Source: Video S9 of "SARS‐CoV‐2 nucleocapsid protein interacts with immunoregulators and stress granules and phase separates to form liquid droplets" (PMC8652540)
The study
The authors look for human proteins that bind the SARS-CoV-2 nucleocapsid protein (NCAP) in A549 lung cancer cells, and study the physical behaviour of purified NCAP mixed with RNA, using the stress granule protein G3BP1 as a comparison.

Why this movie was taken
It is part of a test of the material properties of NCAP droplets. There are no cells in the field. Recombinant GFP-tagged NCAP, made in bacteria, was mixed with total RNA from arsenite-treated A549 cells (the general assay uses 60 µM protein and 0.05 µg/µL RNA), and a drop was placed in a glass-bottom dish. Green is GFP-NCAP; the RNA is not labelled. Single panel, fluorescence time-lapse. The methods give one image every 0.5 s for 5 or 20 min for such movies, but this file has 109 frames and no clock, so its real timing is unsure. No scale bar is visible and the scale is not stated.

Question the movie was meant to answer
How do GFP-NCAP droplets behave over time when left in contact with a glass surface: do their shape, size, brightness or contacts with each other change?

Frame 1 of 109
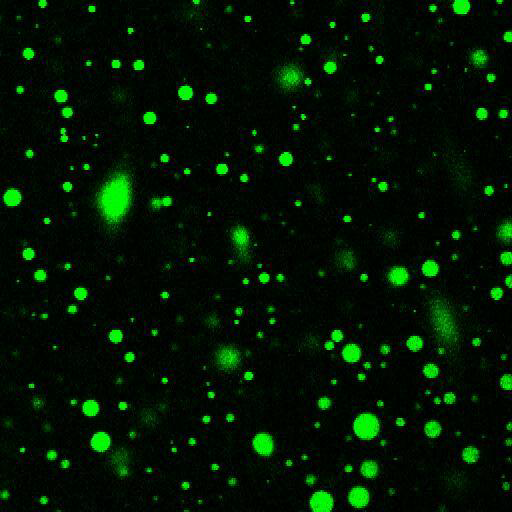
This is a reconstituted condensate system, with no cells to supply chaperones, ATP or other regulators. It is described as purified GFP-NCAP with total RNA from stressed A549 cells, but companion videos show this same field in RFP-G3BP1, with that signal in the same bodies. The droplets therefore probably also hold G3BP1, which binds NCAP's N-terminal end directly [PMC11044841]. From other work, NCAP has an RNA-binding domain and a dimerization domain flanked by disordered regions [PMC7820290], so one protein can bridge several RNAs and each RNA can hold many proteins. Above a threshold concentration, that network separates into a protein-rich phase, which probably helps the virus package its genome. Resting the droplets on glass tests their material state: fluid droplets may wet the surface, spread and fuse, whereas gel-like ones should keep their shape and stick without merging.

At the start, NCAP has already condensed. GFP-NCAP is concentrated in many droplets of widely varied size, with little signal between them. Most sharp droplets have round outlines, as expected if surface tension shaped them, though a still image cannot show whether they remain fluid. Several close neighbours, including a pair beside a larger droplet, stay distinct, either just meeting or slow to fuse. Hazy, sometimes elongated bodies are probably condensates out of focus; one frame cannot say whether they float above the focal plane or rest on the glass below it. The brightest droplets are saturated, so their internal NCAP density cannot be compared.

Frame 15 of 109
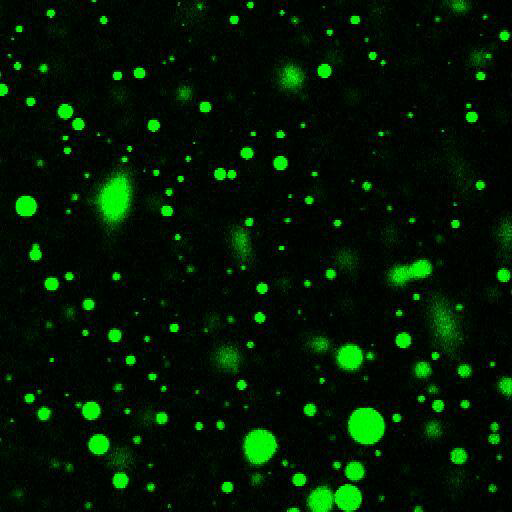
The NCAP–RNA condensates behave as liquids while suspended. The close pair beside the larger droplet joined into an elongated body within a few frames and soon relaxed to a single sphere, so its molecular contacts can rearrange and surface tension can round it.

Sharp droplets drift past while the hazy bodies stay put, so these are probably condensates held on the glass below the focal plane. The newly fused droplet then blurred beside one of them, and another droplet in the upper left blurred in place, probably as they landed and began to spread. A mobile droplet has also met a stationary one to its left; they are joined by a broad neck but have not rounded, perhaps because adhesion pins them.

Two large droplets show cross-sections more than twice as large as at the start, without enough visible fusion to explain it, so they are probably sinking through the optical section, though mergers out of focus could contribute.

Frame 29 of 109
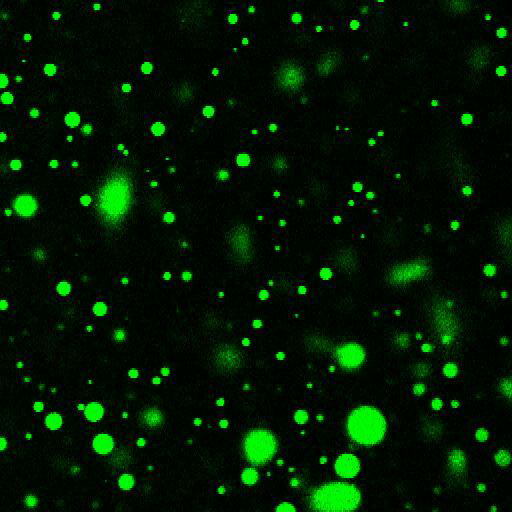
The NCAP–RNA droplets still flow on reaching the glass, but adhesion now competes with surface tension. In suspension, the small pair near the centre touches, merges and becomes round within about five frames, and another small pair on the right also fuses. Away from the surface, therefore, the protein–RNA contacts rearrange readily.

At the bottom edge, two large neighbours join early and fill in their neck, but remain an oval. Larger droplets relax more slowly, though the left partner's soft edge suggests it was already adhering. The pair I described as broadly necked has also lost its waist, becoming a smooth, dimmer rod: the contents coalesced while the outline probably stayed pinned.

Several sharp, drifting droplets, including one beside the fixed patch near the top, blur and fade almost in place. That one loses most of its brightness within about ten frames while others stay sharp, fitting landing and flattening below focus. Older patches dim too, but by only about a fifth to a quarter. Suspended droplets are saturated and cannot serve as a reference, so bleaching or a slow focal drift may contribute to that shared decline. NCAP probably binds the charged glass strongly.

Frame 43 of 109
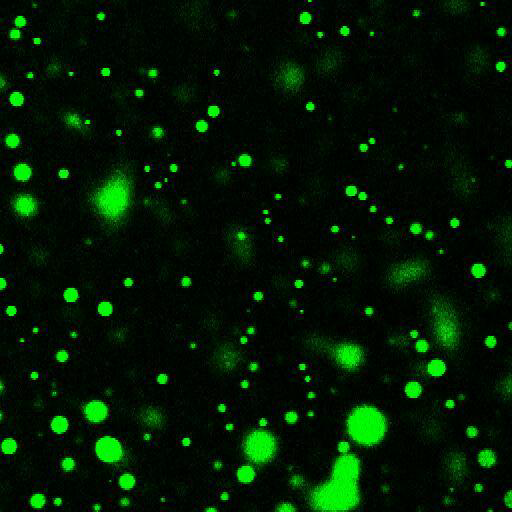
Adhered NCAP–RNA condensates remain liquid enough to take in new material, but their grip on the glass keeps them from rounding. At the bottom edge, the round droplet meets the oval I described earlier and a neck opens within a few frames. That neck then broadens, yet the merged body stays lopsided, with the oval's outline nearly fixed. Large size also slows relaxation, but pinning by protein–glass contacts probably contributes.

The large fixed patch on the left shows the same contest: it absorbs the small droplet beside it, leaving a lasting bulge at the contact. On the right, a bright droplet over a dim patch loses its separate outline as the patch's lower end brightens, probably spreading into the adhered layer. Patches can therefore grow by capturing settling droplets.

Another upper-left droplet blurs and fades in place, consistent with landing. The stationary left-edge droplet and the one attached to a faint tail also soften, probably sinking as their bases spread.

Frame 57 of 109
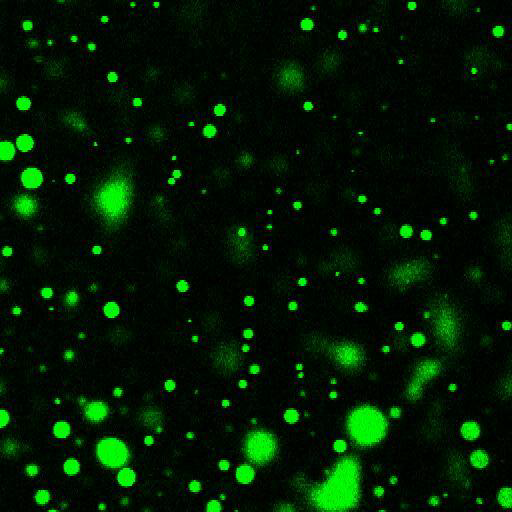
Spreading on the glass now brings NCAP–RNA droplets together: two sharp, separate droplets at lower right blur first, then join into a dim body that keeps a waist. The order suggests that both landed and their widening bases met, so wetting itself drives contact. A suspended pair of this size would probably have rounded sooner, so adhesion likely holds the outline.

The bottom-edge body fills in its neck, becoming a wedge rather than a sphere. Its interior still flows, while its edge probably remains pinned. In the right-hand patch that captured a droplet, the bright lower end evens out, consistent with the new material spreading through the layer.

Landing continues: droplets near the centre and right soften and fade nearly in place. By contrast, the largest round droplet hardly changes. It may spread more slowly, or its tall middle may still fill the focal plane. Some apparently touching neighbours remain separate, perhaps because they sit at different heights.

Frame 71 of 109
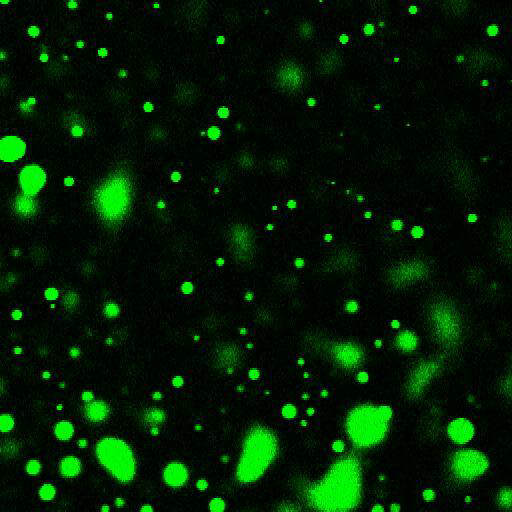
Where NCAP–RNA droplets fuse now largely decides whether they can round up. At the left edge, two sharp, apparently suspended droplets join and become nearly round within about six frames, as far as the cut-off view shows. Two pairs near the bottom open necks earlier and fill in their waists, yet remain an oval and a rod. Their larger partners slow relaxation, but one already had a soft, spreading edge, so pinning to the glass probably adds to the delay. The pair that met by spreading has likewise lost its waist without rounding: its liquid levels while its footprint holds.

The largest droplet joins its small neighbour only at the end, near frame 70, after many frames side by side. They may have sat at different heights, or a thin solvent film may have delayed contact. The large droplet below the left-edge pair also forms a bridge to a softened one, linking mobile and adhered condensate.

More droplets blur nearly in place, consistent with continued landing, but focus now wavers too. Fixed patches dim together by roughly a third around frames 67–68 and have recovered or brightened by frame 71, so dimming and blurring at that moment cannot be read as landing alone, and the left-edge bridge may be partly revealed by the returning focus.

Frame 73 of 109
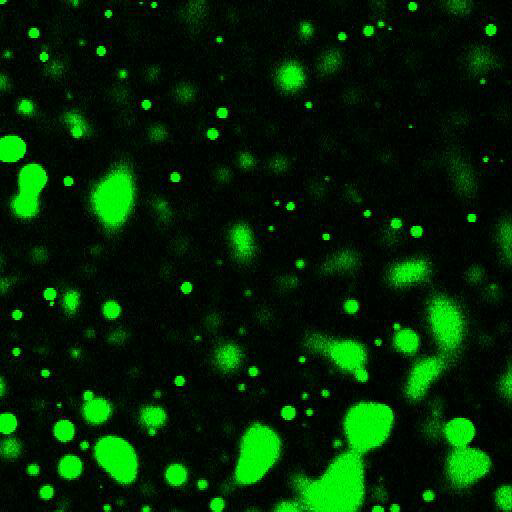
The adhered NCAP–RNA layer seems to come into view because the focus moves toward the glass: fixed patches across the field brighten and sharpen together within two frames, while many small suspended droplets fade or shrink. Sudden protein recruitment would not do both everywhere at once. The shift supports the view that the patches lie on one surface below the suspended droplets. It also means that some of the dimming and blurring I earlier read as spreading and landing may have been focal drift.

Fusion continues. The largest droplet absorbs its small neighbour, whose bump flattens to a rounded corner in two frames, so even this large body still flows. The left-edge bridge becomes a thick neck, probably by real flow, though the lower focus exaggerates it. The largest droplet now appears joined to the wedge below it, and the tailed patch to a small droplet. These contacts could be new, or could have existed nearer the glass, hidden until now.

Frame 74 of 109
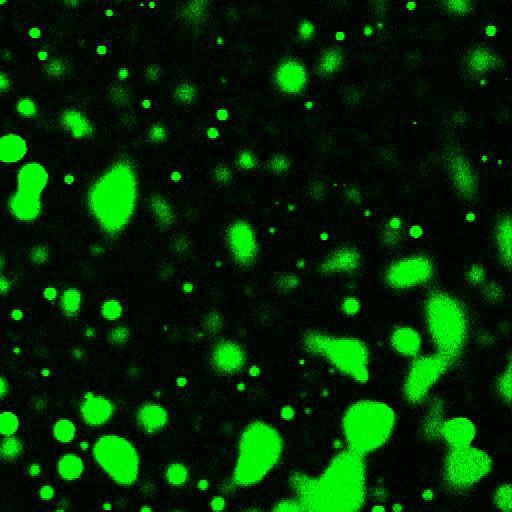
Focus appears to be still moving toward the glass, showing that NCAP–RNA condensates reach further along the surface than they did in the higher section. Fixed patches brighten and gain firmer edges across the field while many small suspended droplets shrink or vanish, so this is not rapid growth. The strand linking the two elongated patches on the right becomes nearly as bright as the bodies it joins, suggesting an existing low bridge of adhered condensate rather than a new fusion.

Some real flow continues alongside this. The small droplet on the tailed patch loses its constriction and becomes a pointed corner, consistent with its contents draining into the patch, although the lower focus may help hide the notch. The largest droplet's flattened top rounds slightly, as surface tension smooths the trace of its recent merger. The tiny droplet touching the round one between the patches disappears; it could have been absorbed, or left the focal plane as other small droplets did.

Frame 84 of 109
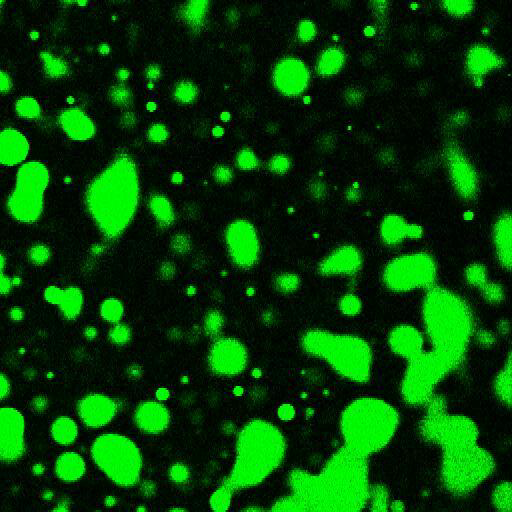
Capture of settling droplets continues to build the adhered NCAP–RNA layer. A small droplet over a dim patch on the right gives way early to a larger, brighter round body, as expected if it drained into the patch. At the left edge, a sharp droplet and its softer neighbour coalesce into a smooth rod. The necked pair above gradually fills its waist without becoming round, so the liquid flows while the glass probably pins its outline. The upper droplet of the lower-right pair loses its sharp edge and blends into the patch below, probably by spreading.

Only in the last two frames do fixed patches brighten and widen everywhere, consistent with another step of focus toward the glass. New-looking links, such as those from the branched body to its round and oval neighbours, could therefore be existing low bridges. More convincing is the small droplet left of centre, which closes in on its patch before that step and then shares a neck with it.

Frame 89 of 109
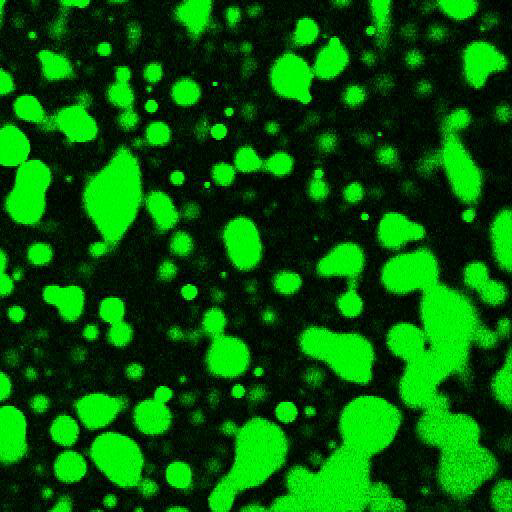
Small NCAP–RNA droplets are being captured by larger bodies, and their contents still flow after contact. Beneath the large round droplet at upper centre, a tiny neighbour closes its gap, attaches by about frame 87 and becomes a beak on the rim. Another reaches the adjacent oval and forms a similar point. Both move before they attach, so these are real captures rather than bridges revealed by focus. The small droplet over a dim patch right of centre also loses its separate outline by about frame 87, leaving one rounder body.

Older contacts level out too: the knob on the right-hand body and the neck at the bottom edge both fill in, whereas the larger left-edge dumbbell keeps its waist. Bigger volumes relax more slowly, and adhesion to the glass probably adds resistance.

Patches brighten across the field in two steps, between the first two frames and again in the last, with little change between. Both fit lower focus, so the strengthened faint bridges at upper left and right need not be new.

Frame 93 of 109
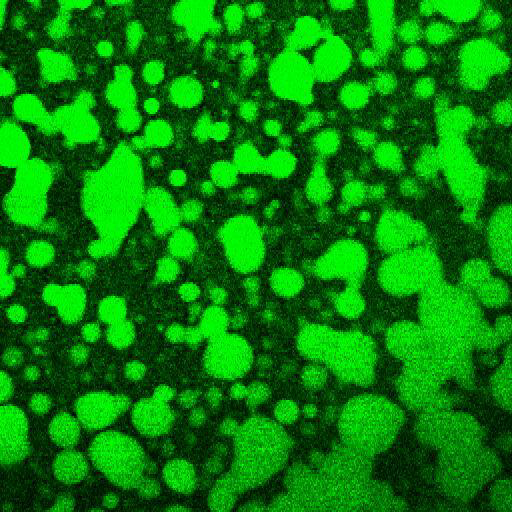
The NCAP–RNA condensates are now being viewed close to the surface they wet, and their bases prove wider and more lobed than their upper parts. Fixed patches sharpen and broaden in step over these four frames, and small ones appear throughout the gaps, too uniformly for sudden growth. In the last frame even large bodies dim while keeping their outlines, increasingly so toward the bottom of the field and somewhat more on the right. Focus descending while each image was scanned would explain the downward trend, with a slight tilt perhaps adding the left–right difference; NCAP is probably not leaving.

The haze between droplets also rises, especially away from that dimmed corner. It may be a thin NCAP film or tiny condensates adsorbed to the glass, which would support strong protein–glass binding.

Some flow is still credible: the upper oval's beak disappears as its outline rounds, whereas the beak on its larger neighbour persists, perhaps pinned. The pore in the right-hand cluster closes and nearby bridges thicken, but these could be lower sections through bases already joined.

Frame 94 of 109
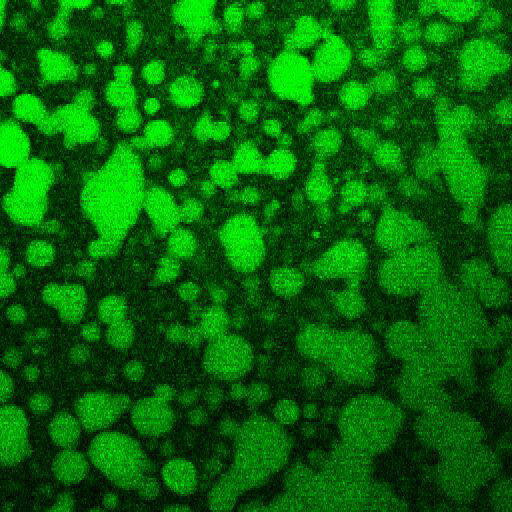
The NCAP–RNA condensates show no clear new flow or fusion in this single step. Their footprints stay put while nearly all of them dim: by roughly a tenth in the upper half but by a quarter to two fifths in the lower half, with the change setting in near mid-field. Dissolving droplets should shrink or lose their edges, and bleaching should not divide the field this way. Focus has probably dropped further into the glass while the image was being scanned.

The weaker signal does reveal how the adhered bodies are built, because fewer are saturated. The lobed body at upper right now shows a rounded bright core within a dimmer skirt, and linked droplets near the centre are brighter than the bridge between them. Thick, still-domed condensate joined by thinner wetted films would produce this, though differences in NCAP density cannot be excluded.

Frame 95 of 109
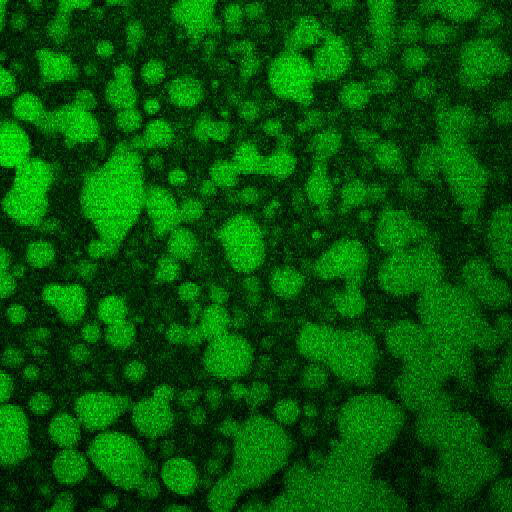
The NCAP–RNA condensates are probably being seen lower still, through the bases that hold them on the glass, rather than losing protein. The upper half dims sharply, most of all at upper right, while bodies near the bottom barely change and large outlines stay in place. Dissolution or bleaching should not follow that pattern; a focus shift partway through the previous scan would, with the top now catching up. A slight tilt may explain the lasting left-to-right gradient.

The linked droplets near the centre now share a broad bridge almost as bright as themselves, and the left-hand wedge's tail still ends in a rounded knob, perhaps the footprint of a captured droplet. The central oval keeps its one-sided shoulder, so its base is not simply round even though its upper part was a smooth oval, possibly because the edge is pinned. Because the section has shifted again, no new fusion is clear.

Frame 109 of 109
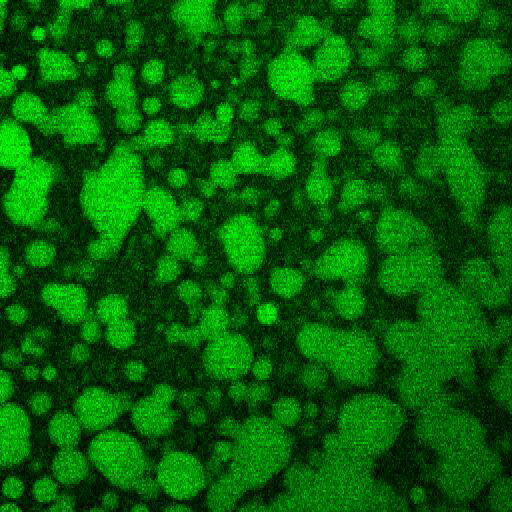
NCAP–RNA droplets are landing on the glass and wetting it, now seen most directly because well-isolated old footprints hold their size to within about a tenth, while the field as a whole brightens only about 12%, so focus is fairly steady. The round droplet near the bottom edge widens gradually by about a third while its neighbours stay fixed. It does not dim, so the thin optical section probably still lies wholly inside it: its contact area grows as the liquid above drains outward. New droplets keep arriving as small bright spots. Two in the lower left corner roughly double in width over about twelve frames, and one beside the large round body also broadens. A late arrival to the upper right of that body appears by frame 105 and is already widening while still the brighter of them. This supports my earlier landing interpretation, despite the previous focal shifts.

Adhered bodies change more slowly. The left-hand wedge's terminal knob blends into a thicker tail, and a new droplet attaches to a small patch above centre, yet the left-edge dumbbell and other necked pairs persist. The condensate therefore still flows, while protein–glass contacts probably draw fresh droplets outward and pin older edges. Gradual hardening could also slow the older bodies, but shape alone cannot separate it from pinning.

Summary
GFP-NCAP and RNA form a condensed liquid phase without any cellular machinery. Companion videos show this same field in RFP-G3BP1, with that signal in the same bodies, so the droplets probably contain G3BP1 as well. NCAP probably bridges many RNAs, and surface tension rounds the resulting droplets while adhesion to glass spreads them. Real times are uncertain; at 0.5 s per image, the file would span about 54 s. NCAP has already condensed at frame 1, mostly into separate round droplets, with some hazy patches probably already on the glass. Through frame 29, small suspended pairs fuse and round within a few frames. By frame 43, adhered bodies capture droplets and fill in necks but stay lopsided. From frames 43 to 71, spreading bases meet and merge, and the largest droplet begins absorbing a neighbour, which it flattens into its rim by frame 73. Focus wavers at frames 66–69, then descends stepwise to the glass between frames 71 and 95, revealing a broad, interconnected layer, so its sudden appearance is not growth. From frames 95 to 109, footprints hold while newly landed droplets still widen.

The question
The movie answers this partly. Droplets change shape and contacts: they fuse (frames 1–29), drain into adhered bodies (29–43, 84–89) and wet the glass. The clearest spreading is between frames 95 and 109, when one round droplet near the bottom widens by about a third, without dimming, beside stable neighbours, and two newly landed droplets roughly double in width. Large adhered bodies merge but do not round, so the condensate behaves as a liquid that grips glass. Because G3BP1 is probably present, this cannot be credited to NCAP and RNA alone. Size also grows by fusion, but focal shifts exaggerate it around frames 71–95. Brightness cannot report NCAP density, because saturation, focus and possible bleaching confound it. The movie cannot establish absolute spreading rates, or whether droplets harden with age.

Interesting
First, merged bodies flow inside yet keep irregular outlines, as in the left-edge dumbbell through frame 109. NCAP–glass contacts may pin the edges, or older condensate may harden. In other work, NCAP–RNA condensates made in vitro recovered only about 12% of their fluorescence in 2 min after bleaching and fused slowly [PMC7820290], so the quick rounding of small pairs here is notable; G3BP1, droplet size or buffer might account for it. I am confident of the persistence, less so of the cause. FRAP on young and old droplets, with and without G3BP1, on bare and PEG-coated glass, would separate these.

Second, haze fills the gaps between droplets from about frame 93. It could be a thin NCAP–RNA film that helps droplets spread, or merely adsorbed protein or out-of-focus light. My confidence is low. TIRF near and below the condensation threshold, with a GFP-only control and labelled RNA, would test it.

Third, the largest droplet and its small neighbour sit side by side for many frames before joining near frame 70. A solvent film, surface charge or a height difference could delay contact. Confidence is low to moderate, since height was not measured. Fast z-stacks with varied salt and RNA ratio would help distinguish these.

